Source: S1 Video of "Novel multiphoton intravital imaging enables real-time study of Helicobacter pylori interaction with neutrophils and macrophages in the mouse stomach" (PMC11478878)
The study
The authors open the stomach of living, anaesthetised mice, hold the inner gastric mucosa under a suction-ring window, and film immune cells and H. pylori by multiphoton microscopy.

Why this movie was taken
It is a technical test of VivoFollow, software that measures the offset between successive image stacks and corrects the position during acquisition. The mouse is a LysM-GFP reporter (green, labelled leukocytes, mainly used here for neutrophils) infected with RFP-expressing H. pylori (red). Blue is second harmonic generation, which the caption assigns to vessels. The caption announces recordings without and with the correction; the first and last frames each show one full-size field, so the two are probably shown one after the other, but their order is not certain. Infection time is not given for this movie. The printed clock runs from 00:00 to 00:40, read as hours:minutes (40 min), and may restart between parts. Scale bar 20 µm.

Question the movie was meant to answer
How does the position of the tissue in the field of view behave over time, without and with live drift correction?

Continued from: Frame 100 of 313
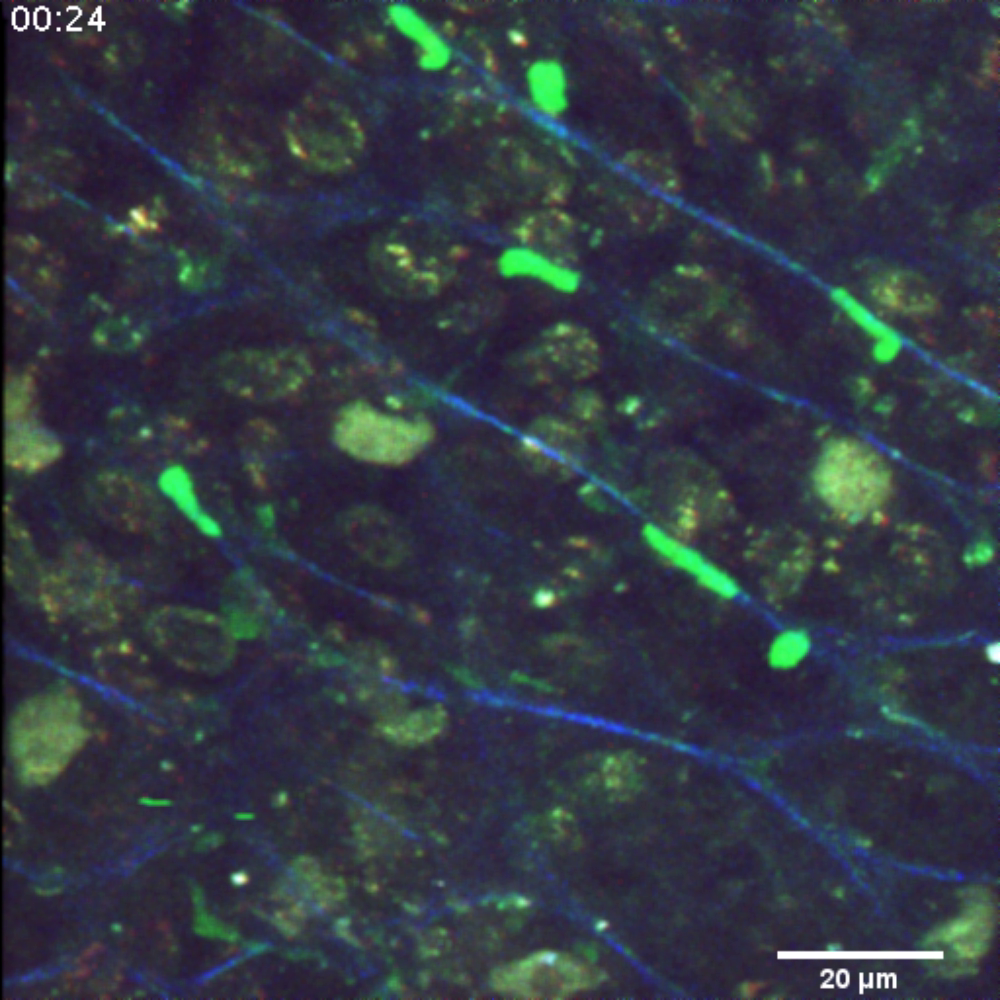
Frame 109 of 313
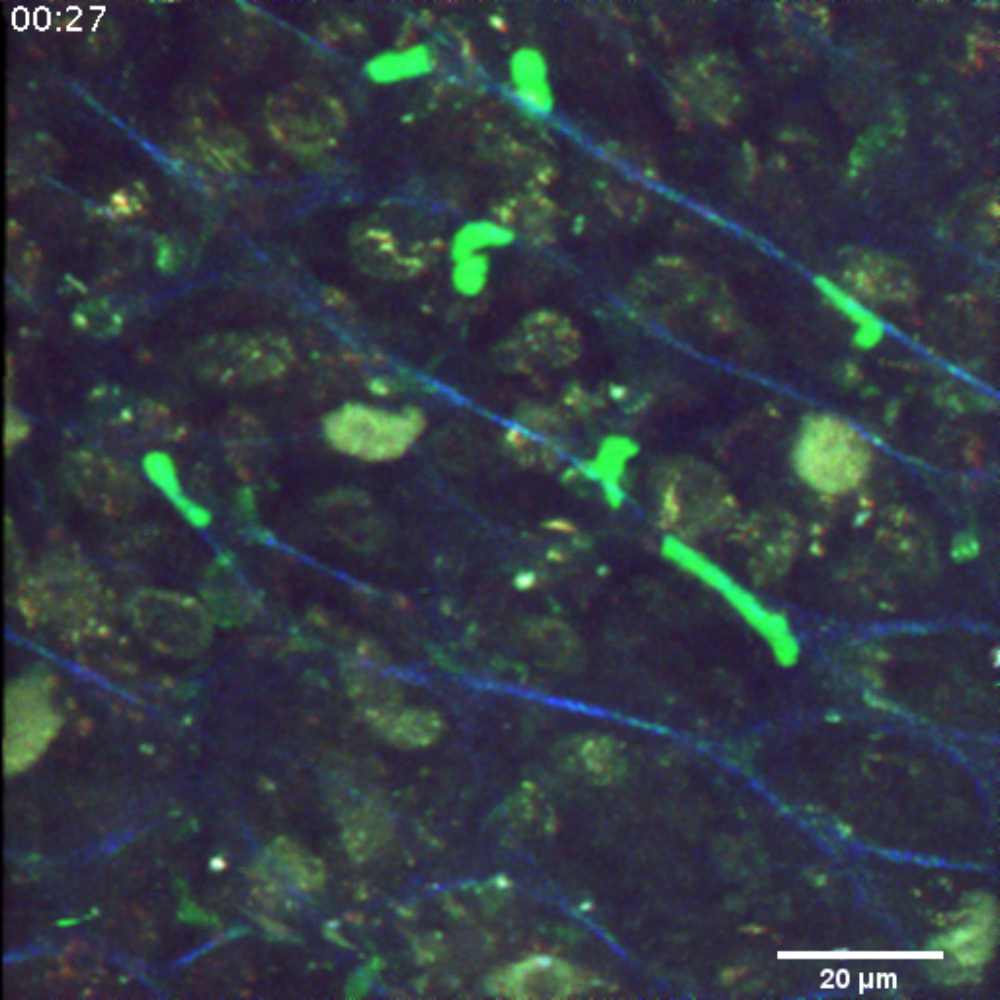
LysM-GFP cells are now changing shape and travelling relative to the tissue, probably by amoeboid crawling rather than simply being carried by blood. On the lower strand, the rod that entered from the fork thins at its waist, bulges at its leading end and then bunches into a lobed body, advancing about 11 µm further from the junction in 3 minutes after drift correction. The compact cell behind it becomes two-lobed, then club-shaped, and by 27 minutes a roughly 20 µm rod reaches along the same path while its rear stays near the junction. Its outline grows about threefold in area, to roughly twice that of other bright cells, so it is probably two cells entering end to end rather than one stretching.

The middle-strand rod, previously held, arches and folds into a hook, while the newer cell near the original neutrophil shortens and turns. The original neutrophil, older hooked rod and dumbbell cell still move essentially with the tissue. Wall creep continues at about 1 µm per minute, so it cannot account for these movements. Vessel boundaries are unlabelled, so crawling within capillaries cannot be distinguished from migration beside them.

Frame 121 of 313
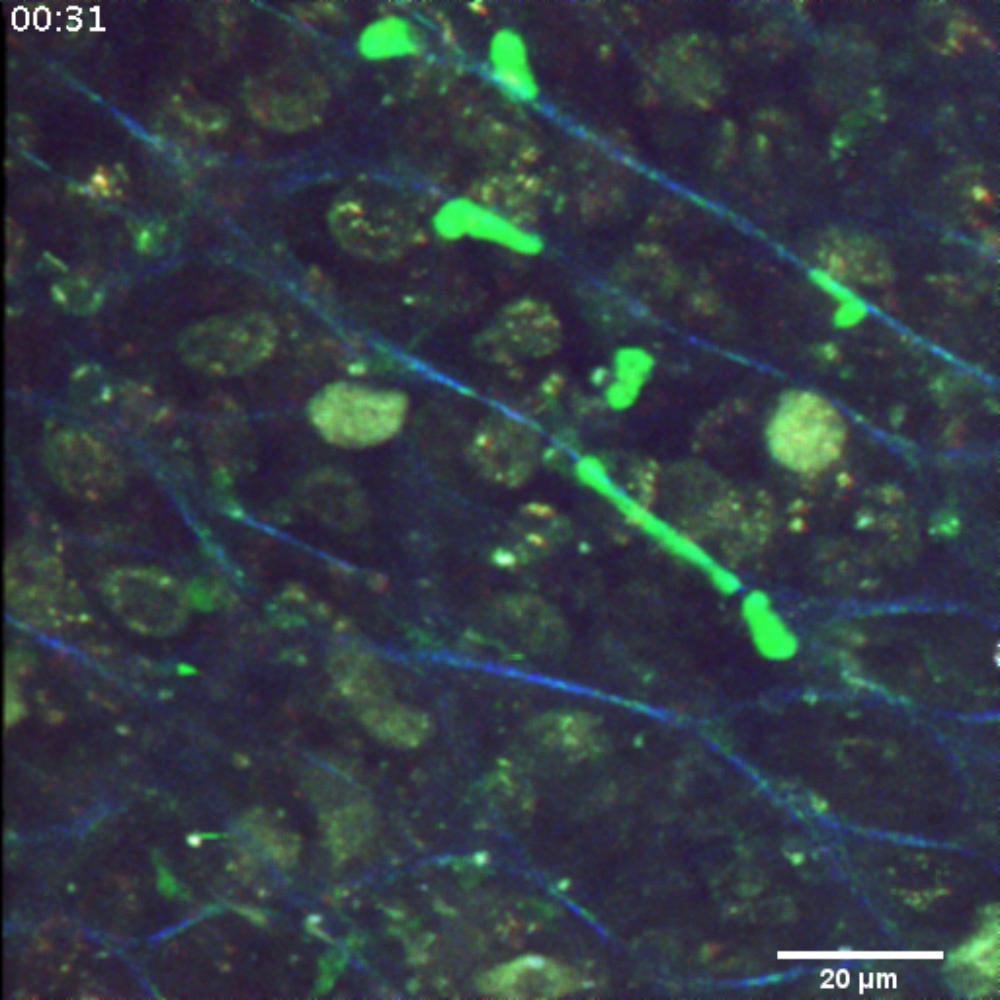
LysM-GFP cells are now clearly motile. The lobed cell leaves its lower strand, travelling about 10 µm relative to nearby tissue in 4 minutes, fast at first, then pausing, then moving again. Such stop-and-go movement with changing shape, heading sideways off the strand, favours amoeboid crawling over blood flow, perhaps into the interstitium; an unseen side capillary remains possible.

The long rod, probably two cells in line, follows behind, advancing about 10 µm along the strand to the site just vacated while staying 21-25 µm long. Its outline briefly reaches about 29 µm at 29 minutes, before a separate compact cell sits behind it at 31, so a further cell touching its rear probably explains that length. On the middle strand, the folded cell straightens into a club about 13 µm long.

The dumbbell cell, held since 5 minutes, finally lets go: after 27 minutes it slides along its strand, travels about 12 µm to a small fading body at 29, and is gone by 30. Long holding followed by sudden departure fits a neutrophil that was wedged or adherent in a narrow vessel and then released. Single-time-point streaks and a compact cell fit blood-borne transit. The original neutrophil and older hooked rod stay held as the uncorrected wall creeps just under 1 µm per minute.

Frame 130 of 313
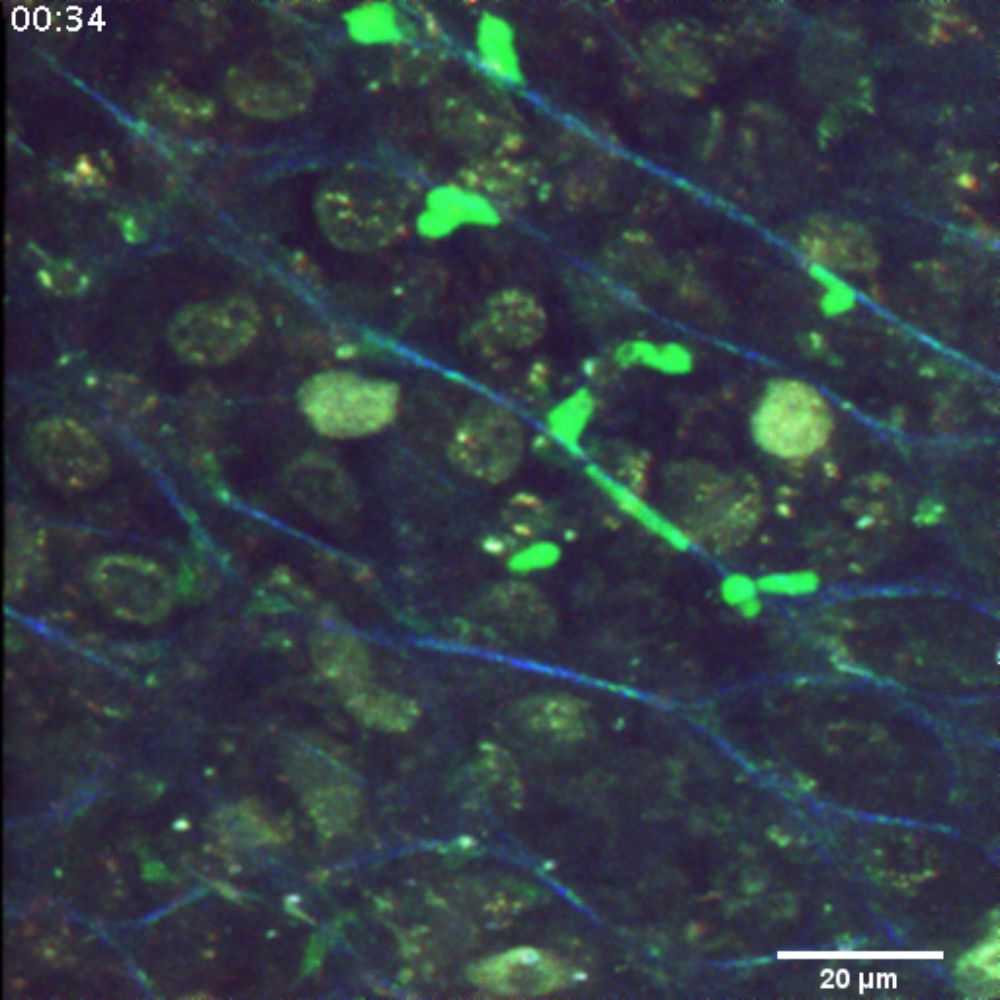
More LysM-GFP cells now turn off the lower strand where the lobed cell did, so neutrophils probably share a route there. The long rod bulges at its leading end, necks by 33 minutes and by 34 is a wedge-shaped body pointing off the strand plus a rod about 15 µm long. Their combined outline still covers the same area, about twice that of the lobed cell, which fits two cells end to end; one cell with a pinched waist is less likely. Following one another keeps an unseen side capillary plausible; a common exit gap fits too. Ahead, the lobed cell elongates and advances about 4-5 µm relative to tissue.

Behind them, the compact cell backs away, vanishes at 33, and two bodies occupy the junction at 34, fitting rapid exchange. A cell appearing at 33 and lengthening by 34 may come from another depth. The middle-strand club splits into two bodies, then looks joined, so it too may be two cells.

Wall creep slows to about 0.7-0.8 µm per minute; the original neutrophil stays held.

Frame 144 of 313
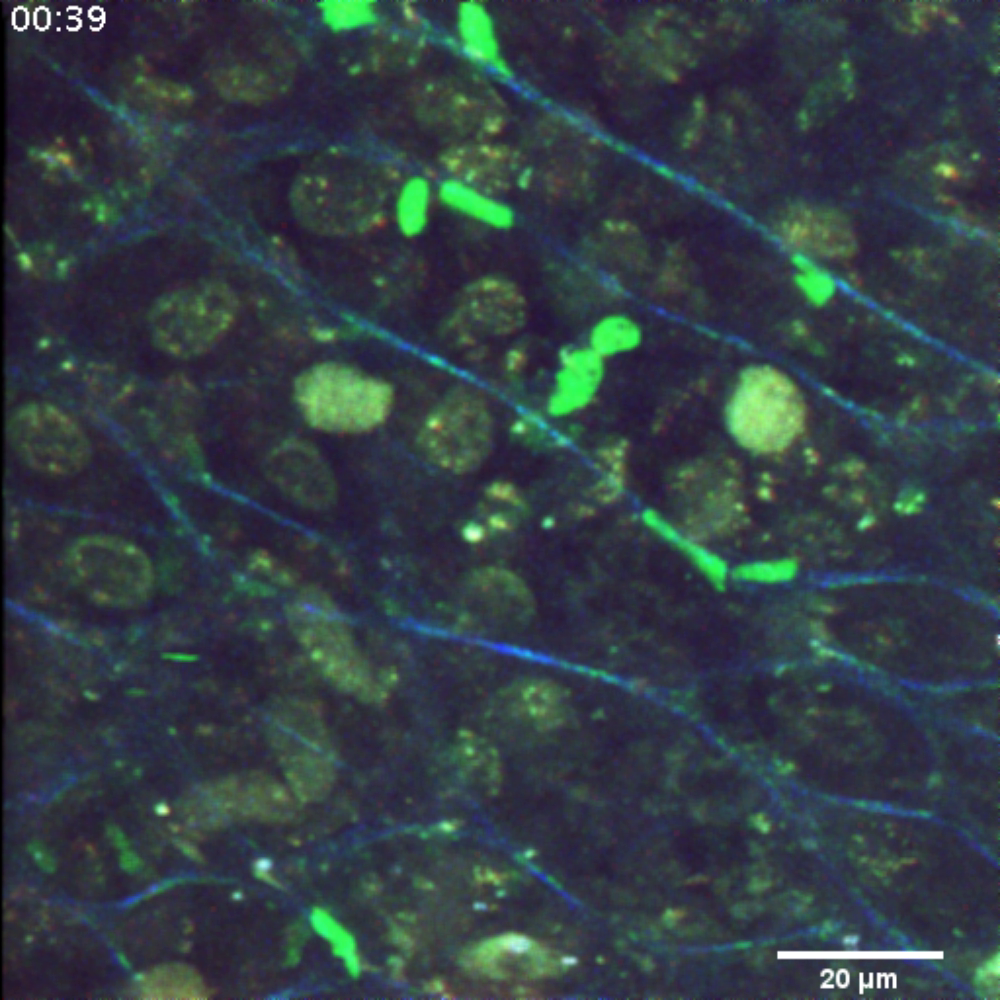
The neutrophils complete their turn off the lower strand, probably by squeezing through a narrow gap. At 36 minutes the off-strand wedge carries a shortening tail along the strand; by 37 the tail is gone and the whole body stands clear of it, and by 38 it touches the lobed cell, which has rounded up and stalled. The off-strand body still covers nearly twice the area of the lobed cell and shows two lobes, so it is probably the wedge and the rod behind it pressed together; a single large cell that had been pinched at the waist cannot be excluded. Broadening after leaving a 2 µm-wide track fits exit from a capillary, but the wall is unlabelled.

Behind it, the compact junction cell first probes away, then stretches to about 13 µm along the same strand, perhaps following. Its neighbour slides off along the branch, and a rod, probably a new arrival, fills its place at 39. The middle-strand body separates into two rods, supporting two cells.

Long-held cells ride the slow creep of the uncorrected wall, about 0.6 µm per minute.

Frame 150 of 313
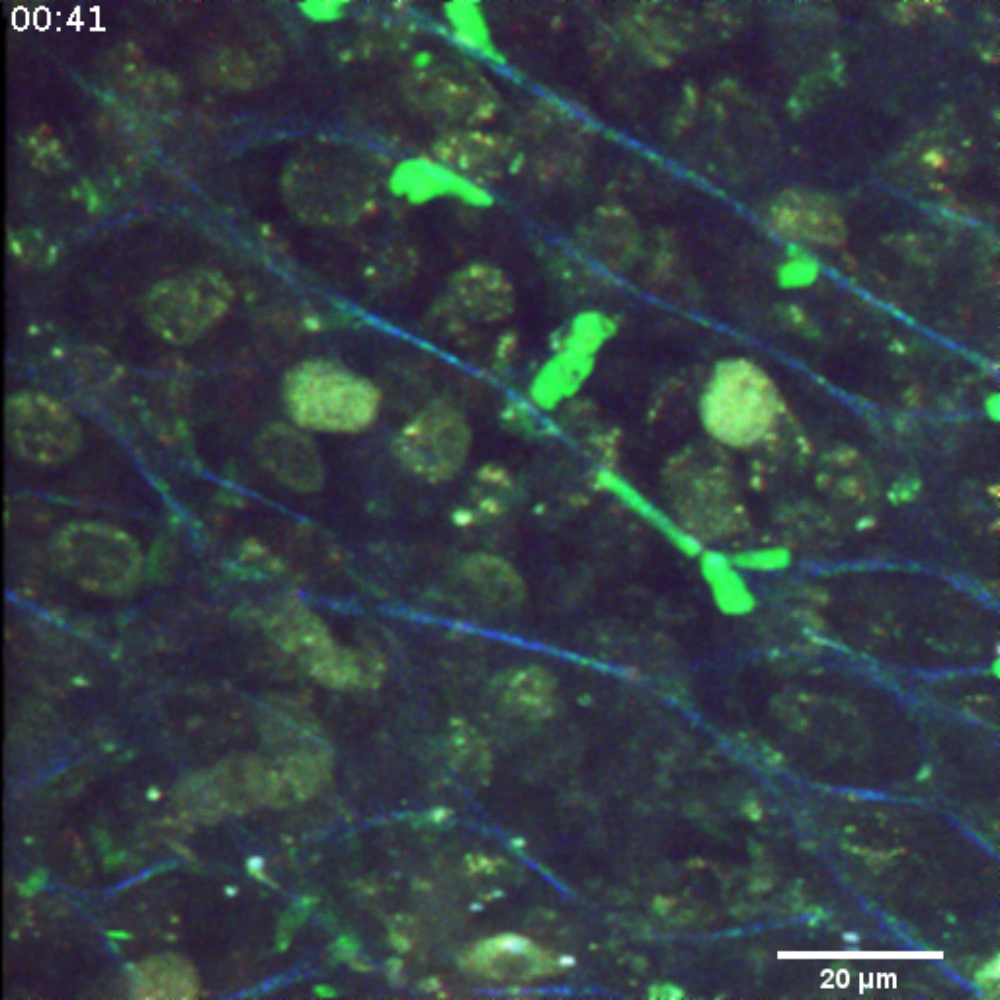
Neutrophils are now using the lower-strand junction as a three-way meeting point. The long LysM-GFP rod lengthens from about 12 to 15 µm, and its leading end advances 5-6 µm relative to nearby tissue in 2 minutes, along the path earlier cells took. Its rear follows by only about 3 µm, as expected of crawling through a narrow channel. A bulb at its rear end by 40 minutes looks by 41 like a separate club about 8 by 4 µm, so it is probably another cell arriving beside the branch rod. This Y-shaped arrangement supports a capillary fork, though vessel walls remain unlabelled.

The off-strand cells stop advancing and settle slightly back toward the strand, pressed end to end, so any exit has stalled. The middle-strand rods come together again, and the upper-strand hooked cell becomes compact in place. A rod near the lowest strand vanishes by 41, fitting detachment into flow or a change of depth.

The uncorrected wall creeps about 1 µm per minute; a few granular cells shift 2-3 µm differently, suggesting local deformation.

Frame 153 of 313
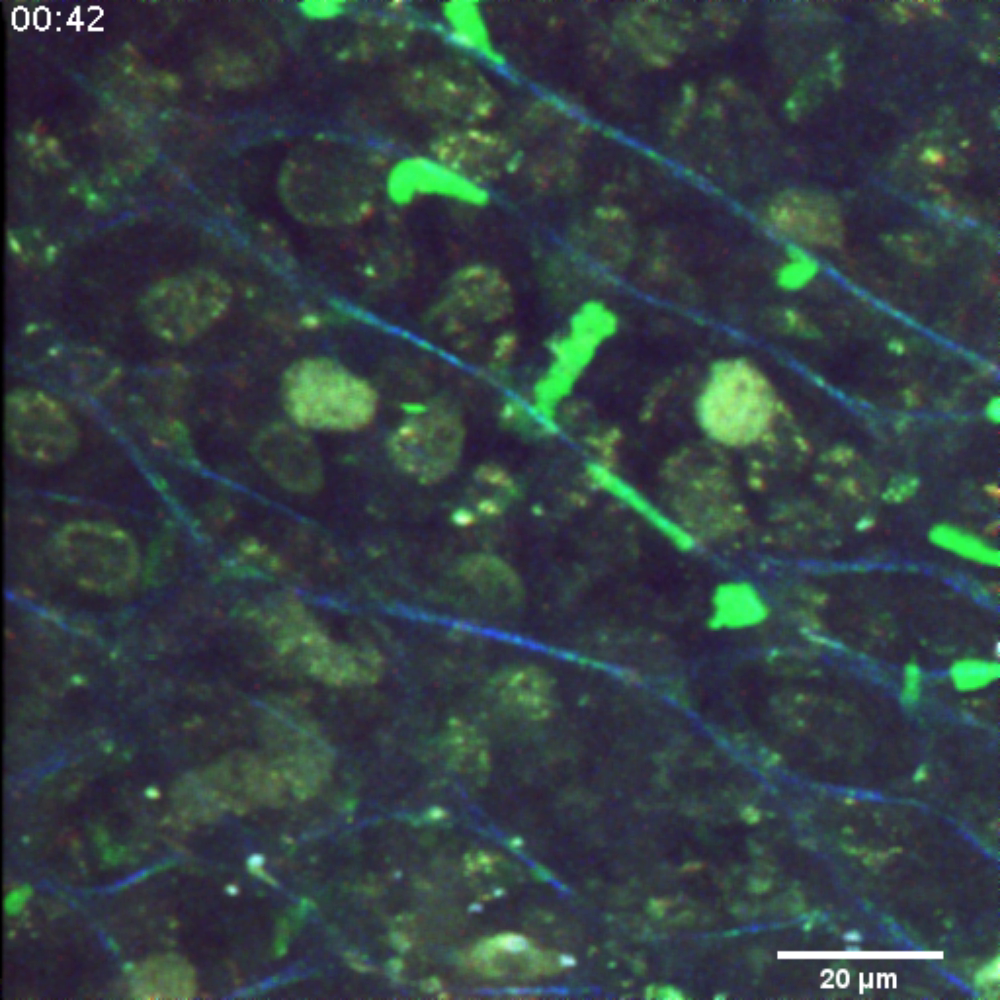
The junction empties within a minute as LysM-GFP cells part ways. The club pulls its narrow end out of the meeting point, contracts into an angular body about 6-7 by 5-6 µm and shifts roughly 3 µm away, so it is probably retracting its front rather than joining the line. The branch rod is gone; a thicker rod appears about 25 µm away, near the continuation of that branch. If it were the same cell, that speed would favour carriage by flow over crawling, but a new arrival is as likely. Another cell enters along a lower strand beside a small, dimmer rod, too far for drift to explain.

The long rod advances only about 1 µm, losing its earlier pace. Ahead of it, the off-strand cells lengthen to about 15 µm and taper back onto the strand, probably still attached there. The middle-strand cell is now a smooth hook with no gap, reopening the possibility of a single deforming cell.

The wall barely moves in this minute, about 0.2-0.3 µm.

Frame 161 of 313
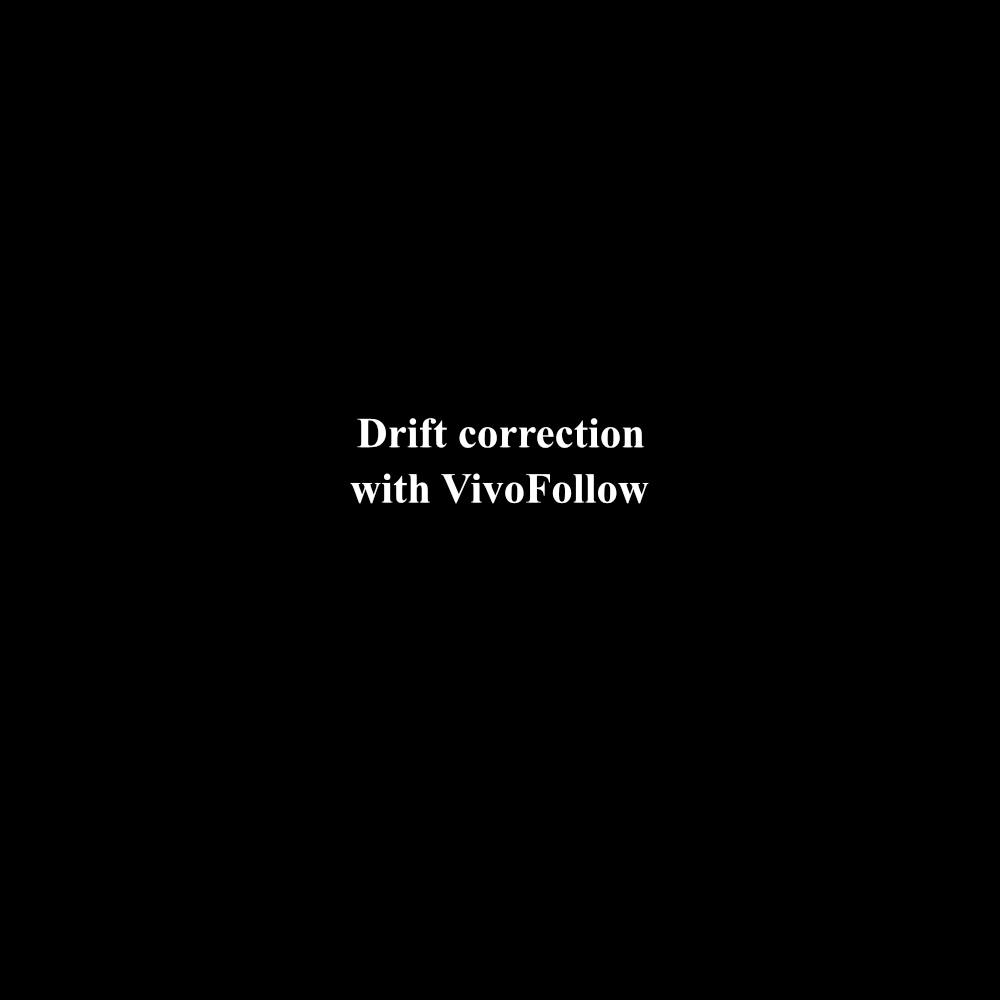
No tissue is visible here: a title card reading "Drift correction with VivoFollow" separates the two recordings. The comparison therefore runs from the uncorrected recording, named on the opening card, to a corrected one.

Without correction, the wall slid roughly 50-55 µm in 42 minutes, a little under half the field. It went fastest at first, slowed later and lurched near 14 and 23 minutes, as expected if slow relaxation of the held tissue combines with small contractions or slips. LysM-GFP cells still deformed, left and crawled relative to their neighbours, so neutrophil behaviour was real but had to be read against moving landmarks.

If correction works, the strands and granular cells should now hold their place while motile neutrophils keep moving. Repositioning between stacks probably cannot remove local stretching or motion within a scan. The next recording may show a different site or time, so individual cells should not be assumed to carry over.

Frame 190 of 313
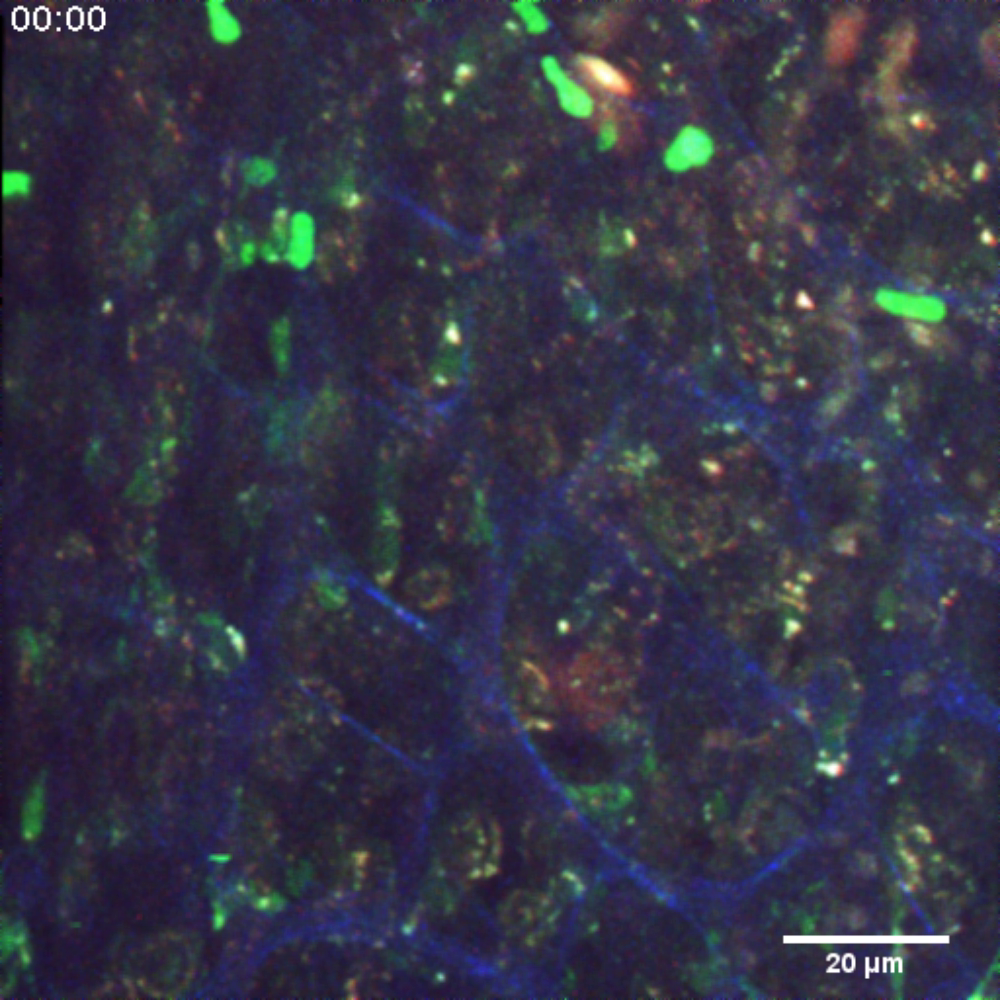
The corrected recording starts with the clock back at 00:00, and the gastric mucosa is organised differently here. Second-harmonic fibres form a branching mesh around rounded compartments up to about 40 by 55 µm, filled with granular cells. These are probably glands cut across, or small groups of them, wrapped by lamina propria; in the study's S3 Video single glands are only about 20 µm wide. This is likely a new site or depth, so earlier cells should not be carried over. The same recording serves as the study's S4 Video, captioned six weeks after infection, so this stomach is chronically infected.

About seven strongly LysM-GFP-positive cells, probably neutrophils, cluster toward one side. Several are rods or clubs 7-9 µm long and about 3 µm wide, and one lies along a faint strand, as expected in narrow capillaries. Their uneven spread may reflect vessel layout or a tilted optical plane. Dimmer, elongated GFP cells between and inside the compartments may be macrophages or monocytes. A diffuse RFP-channel patch about 10 µm across in the large gland is too big for one bacterium; autofluorescence or a bacterial cluster remains possible.

One time point cannot test correction, but the mesh gives fixed landmarks for doing so.

